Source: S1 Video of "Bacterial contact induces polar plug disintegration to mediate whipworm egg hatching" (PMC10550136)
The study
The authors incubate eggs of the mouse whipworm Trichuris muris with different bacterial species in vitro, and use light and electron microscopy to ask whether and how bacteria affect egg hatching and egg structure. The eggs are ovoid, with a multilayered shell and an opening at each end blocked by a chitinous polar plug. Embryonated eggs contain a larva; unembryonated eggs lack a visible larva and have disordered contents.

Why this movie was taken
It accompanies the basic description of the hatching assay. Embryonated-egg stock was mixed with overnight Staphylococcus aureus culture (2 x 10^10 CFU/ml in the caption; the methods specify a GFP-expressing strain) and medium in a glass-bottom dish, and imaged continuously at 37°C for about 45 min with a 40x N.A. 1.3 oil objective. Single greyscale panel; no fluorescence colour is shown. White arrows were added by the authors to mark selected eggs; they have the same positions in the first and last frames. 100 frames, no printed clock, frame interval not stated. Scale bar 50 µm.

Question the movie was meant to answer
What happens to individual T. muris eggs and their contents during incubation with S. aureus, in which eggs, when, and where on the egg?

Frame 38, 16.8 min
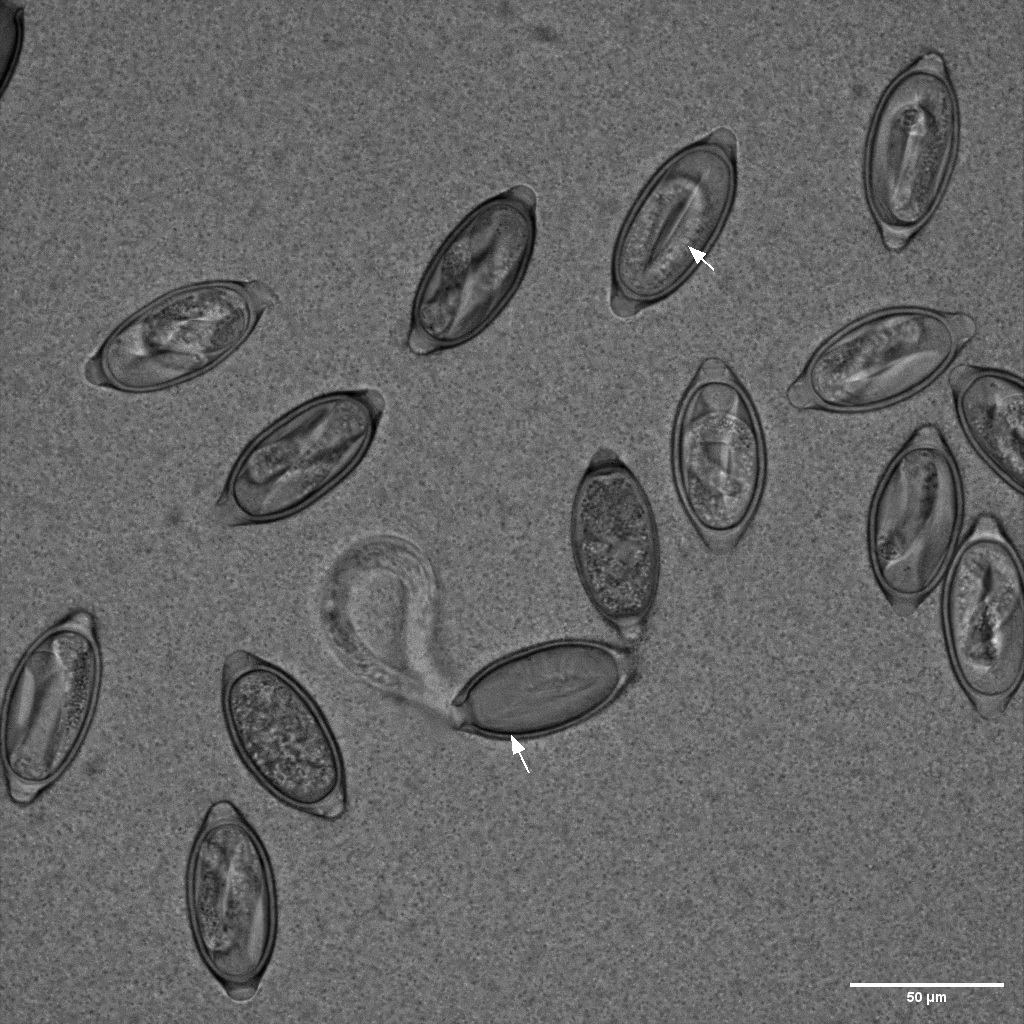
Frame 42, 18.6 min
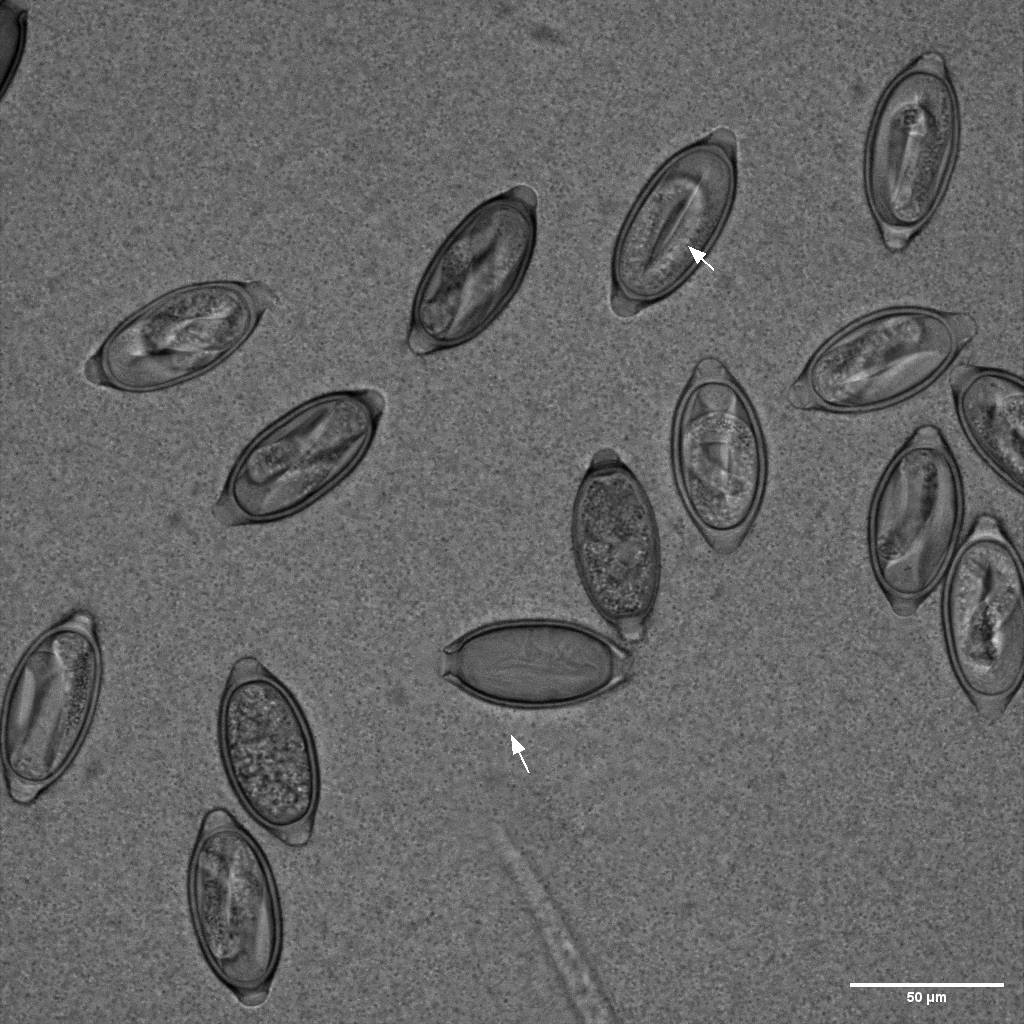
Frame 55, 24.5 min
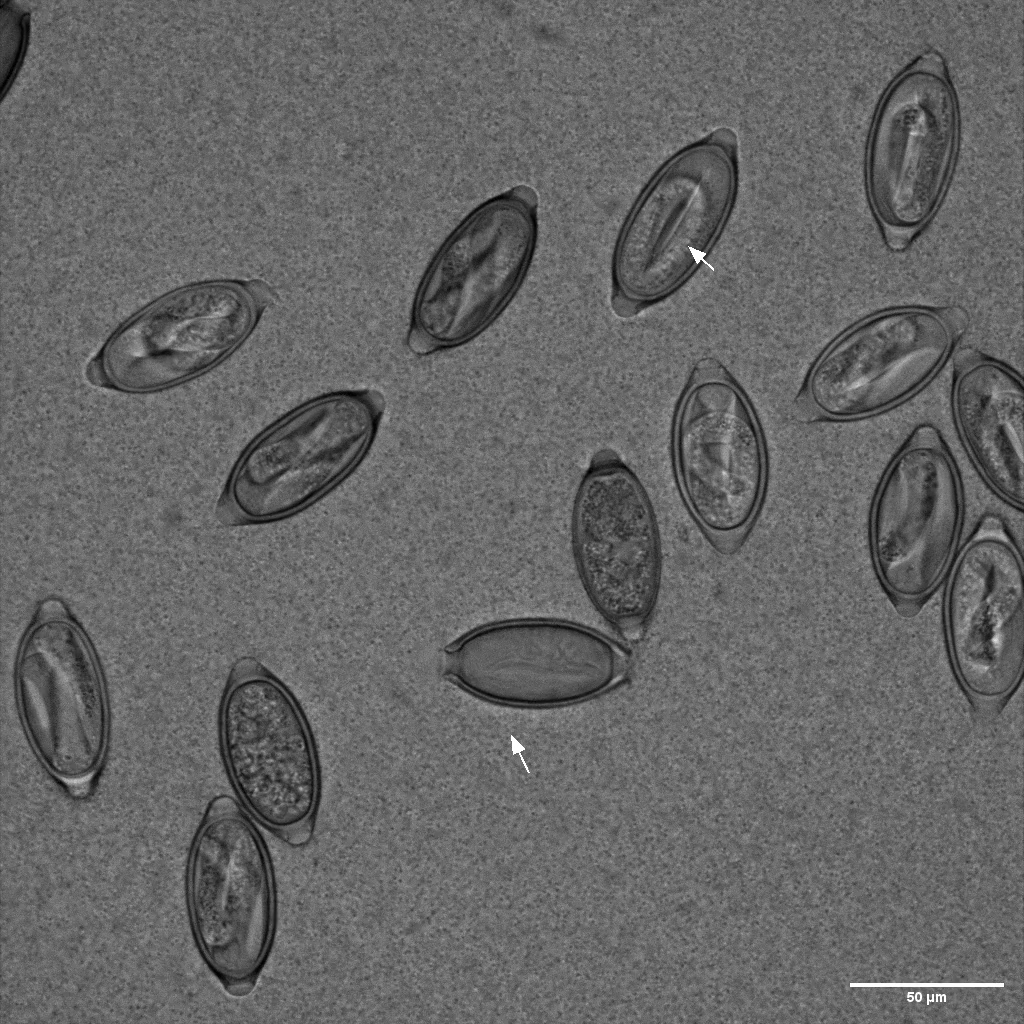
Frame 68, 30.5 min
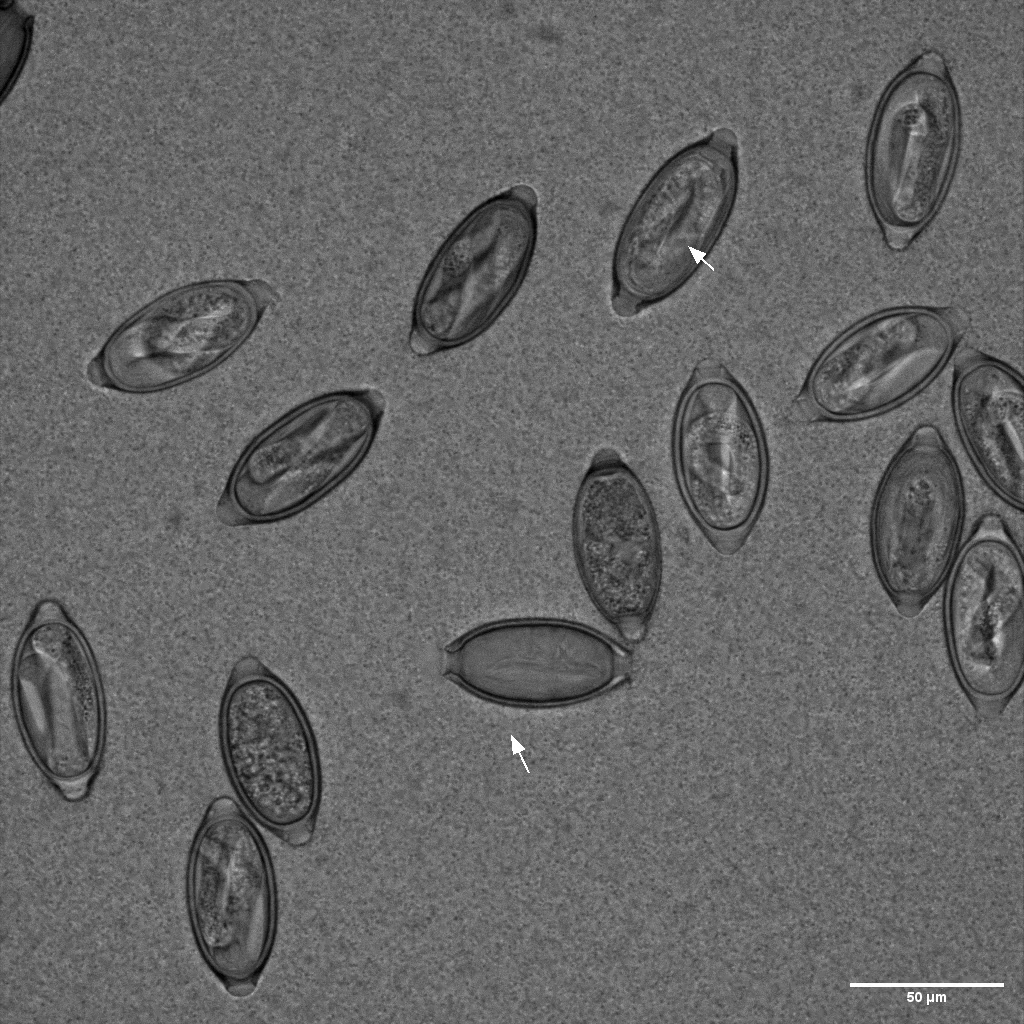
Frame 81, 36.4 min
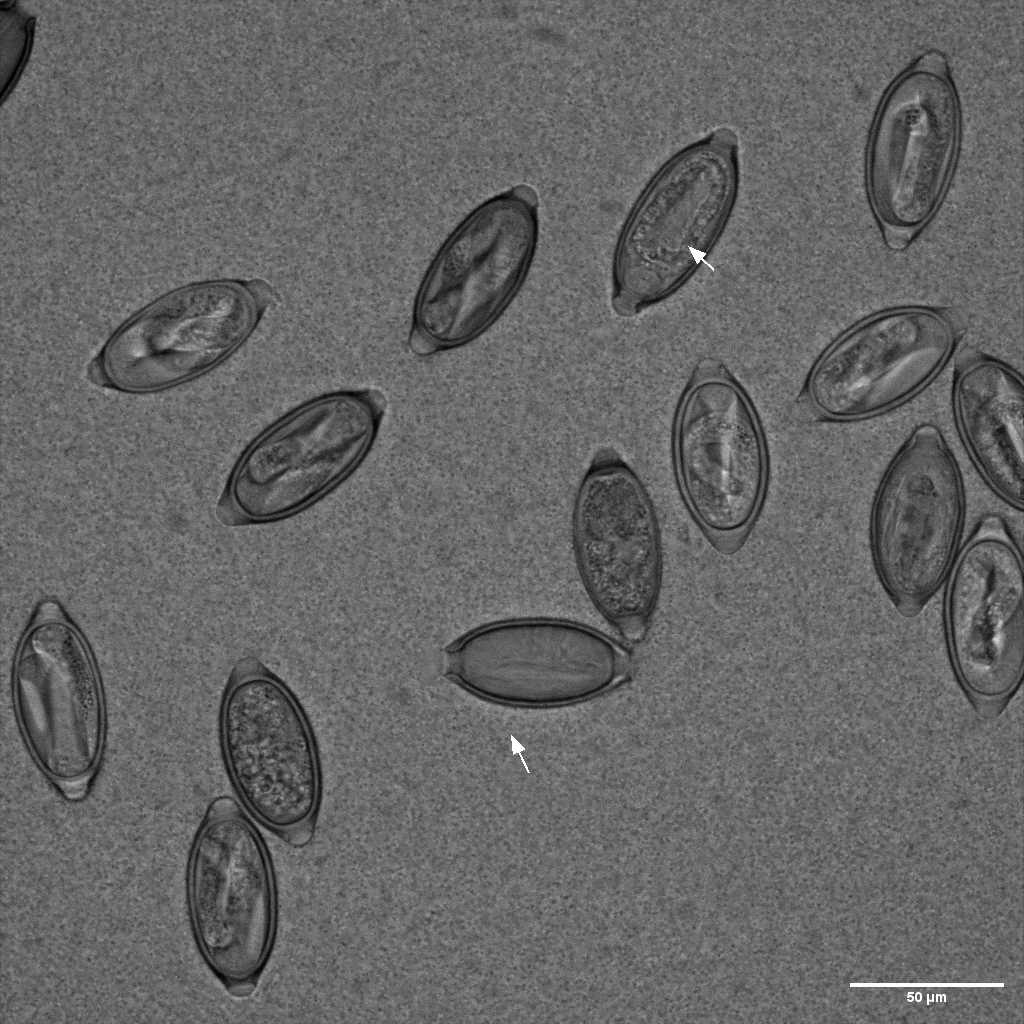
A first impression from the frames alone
The plug the larva does not use also swells, then flattens or disappears at about the time the larva emerges elsewhere. In the upper arrowed egg both poles carry clear rounded caps at 40.9 min. At 42.3 min, with the larva projecting through one pole, the cap at the other pole looks flatter. In the cluster egg the opposite cap, swollen at 38.2 min, is gone by 42.3 min when the larva projects. In the lower arrowed egg the opposite plug loses its rounded outline in the same half-minute that the head emerges. Inference: the two softened plugs share one pressurised compartment, and opening one end releases the pressure on the other. Independent digestion of both plugs would not require this coincidence. Three eggs and half-minute sampling leave the order loose, and tilt during emergence could alter the cap outline.

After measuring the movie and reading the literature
Unused egg plug changes shape around whipworm hatching
In one movie, the cap on the end a whipworm larva does not use lost its dome in 3 of 3 hatching eggs (in the very frame the larva appeared in 2, up to about 1.4 minutes later in 1) and had ballooned beforehand in only 2 of 3; why this happens is untested.

What could not be tested comes first. The proposed cause, pressure shared between two plugs, needs the order of events inside one 27-second frame, cap volumes in 3D, and a puncture experiment. None is available, and the two predictions that could be checked hold in two of three eggs each.

Whipworm larvae leave by one of two plugged poles. In the cluster egg the unused cap is still for many minutes, jumps outward at frame 85, one frame after the exit cap changes, and ends about 3 µm taller. When the larva first projects, at frame 94, the opposite bubble is only a faint trace, while the shell barely moves. In the upper egg the exit plug becomes a sphere at frame 88 and the unused one at about 90. Against prompt collapse, its unused cap is still a dome at frames 94-95 and gone only at 96, while the egg moves and defocuses. In the lower egg the unused plug never balloons, but loses its dome in the frame the larva appears, and a concave line spans the collar next.

So loss of the unused cap around exit holds in 3 of 3 eggs, in the same frame in 2; ballooning beforehand holds in 2 of 3. Of eight caps on unhatched eggs, four gave stable measurements and four failed the fit, though none visibly ballooned or vanished. Two more results weigh against simple pressure release: the shell does not narrow after breach, and one unhatched egg carries an enlarged cap at one pole only.

Shared fluid explains the near-joint ballooning and the loss at exit, but this is inference. The source paper instead proposes larval enzymes reaching both plugs, which explains joint softening and the delayed egg but does not predict same-frame loss. Suction by the departing body, rupture, and chance in three eggs remain open.

Much is known. The source measures swelling of both plugs (Fig 4) and shows a fixed egg with one indented and one spherical plug before exit. The nearest paper, PMC11819529, recounts endosmosis, mounting pressure and swelling at the involved pole, and a degraded but unbreached contralateral plug. What remains is the live timing of the unused cap in these three eggs. The original hatching description could not be read and may already hold it. Faster two-pole imaging would decide.

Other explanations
1) Common enzyme: larval enzymes diffusing in the perivitelline space soften both plugs (the source paper's idea) and the unused one then gives way on its own; about 30%. FOR: explains joint softening, fits the delayed upper egg. AGAINST: does not predict loss in the same 27 s frame in 2 eggs. Compatible with pressure.
2) The unused cap bursts from over-inflation at or just before exit; about 10%. FOR: emptied collar at f95 in the cluster egg. AGAINST: lower egg's cap was never over-inflated. Order within a frame unseen.
3) Chance coincidence or tilt/defocus; about 15%. FOR: three eggs chosen after the event; upper egg moves and defocuses f94-96. AGAINST: shells nearly still at f32-33 (lower) and f93-94 (cluster).
Suction by the departing body is counted within the hydraulic explanation: the concave line at f34 favours it; loss when only the anterior end is out disfavours it.

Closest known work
Nearest: PMC11819529 (opened). T. muris hatching; citing earlier work it says egg volume rises by endosmosis, the plug enlarges at the INVOLVED pole, the outer layer resists mounting pressure, and the larva emerges explosively. Its Fig 4C text calls the contralateral plug of a hatching egg unbreached but partly degraded (fixed, E. coli). Same: pressurised egg, both plugs altered. Left as new: frame-by-frame account of the unused cap ballooning (2 of 3 eggs) and losing its dome around exit (3 of 3).
PMC10550136 (source, opened): both plugs swell and degrade; no timing against exit.
PMC4501204 (opened): counts hatching; no mention of plugs.
The older hatching-process paper cited for plug swelling was not found in the open collection and not read; it may already contain this.

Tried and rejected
Automatic whole-egg segmentation failed for the cluster egg and early upper-egg frames; replaced by fixed pole-centred crops. First pole crops were misplaced and first control crops missed most caps; redone in checks. Automatic cap height failed on low-contrast exit bubbles, so exit-pole timing is by eye, and on 4 of 8 control caps. 'Both plugs always swell' rejected (lower egg). Collapse at exactly f94 in the upper egg rejected (dome at f94-95).

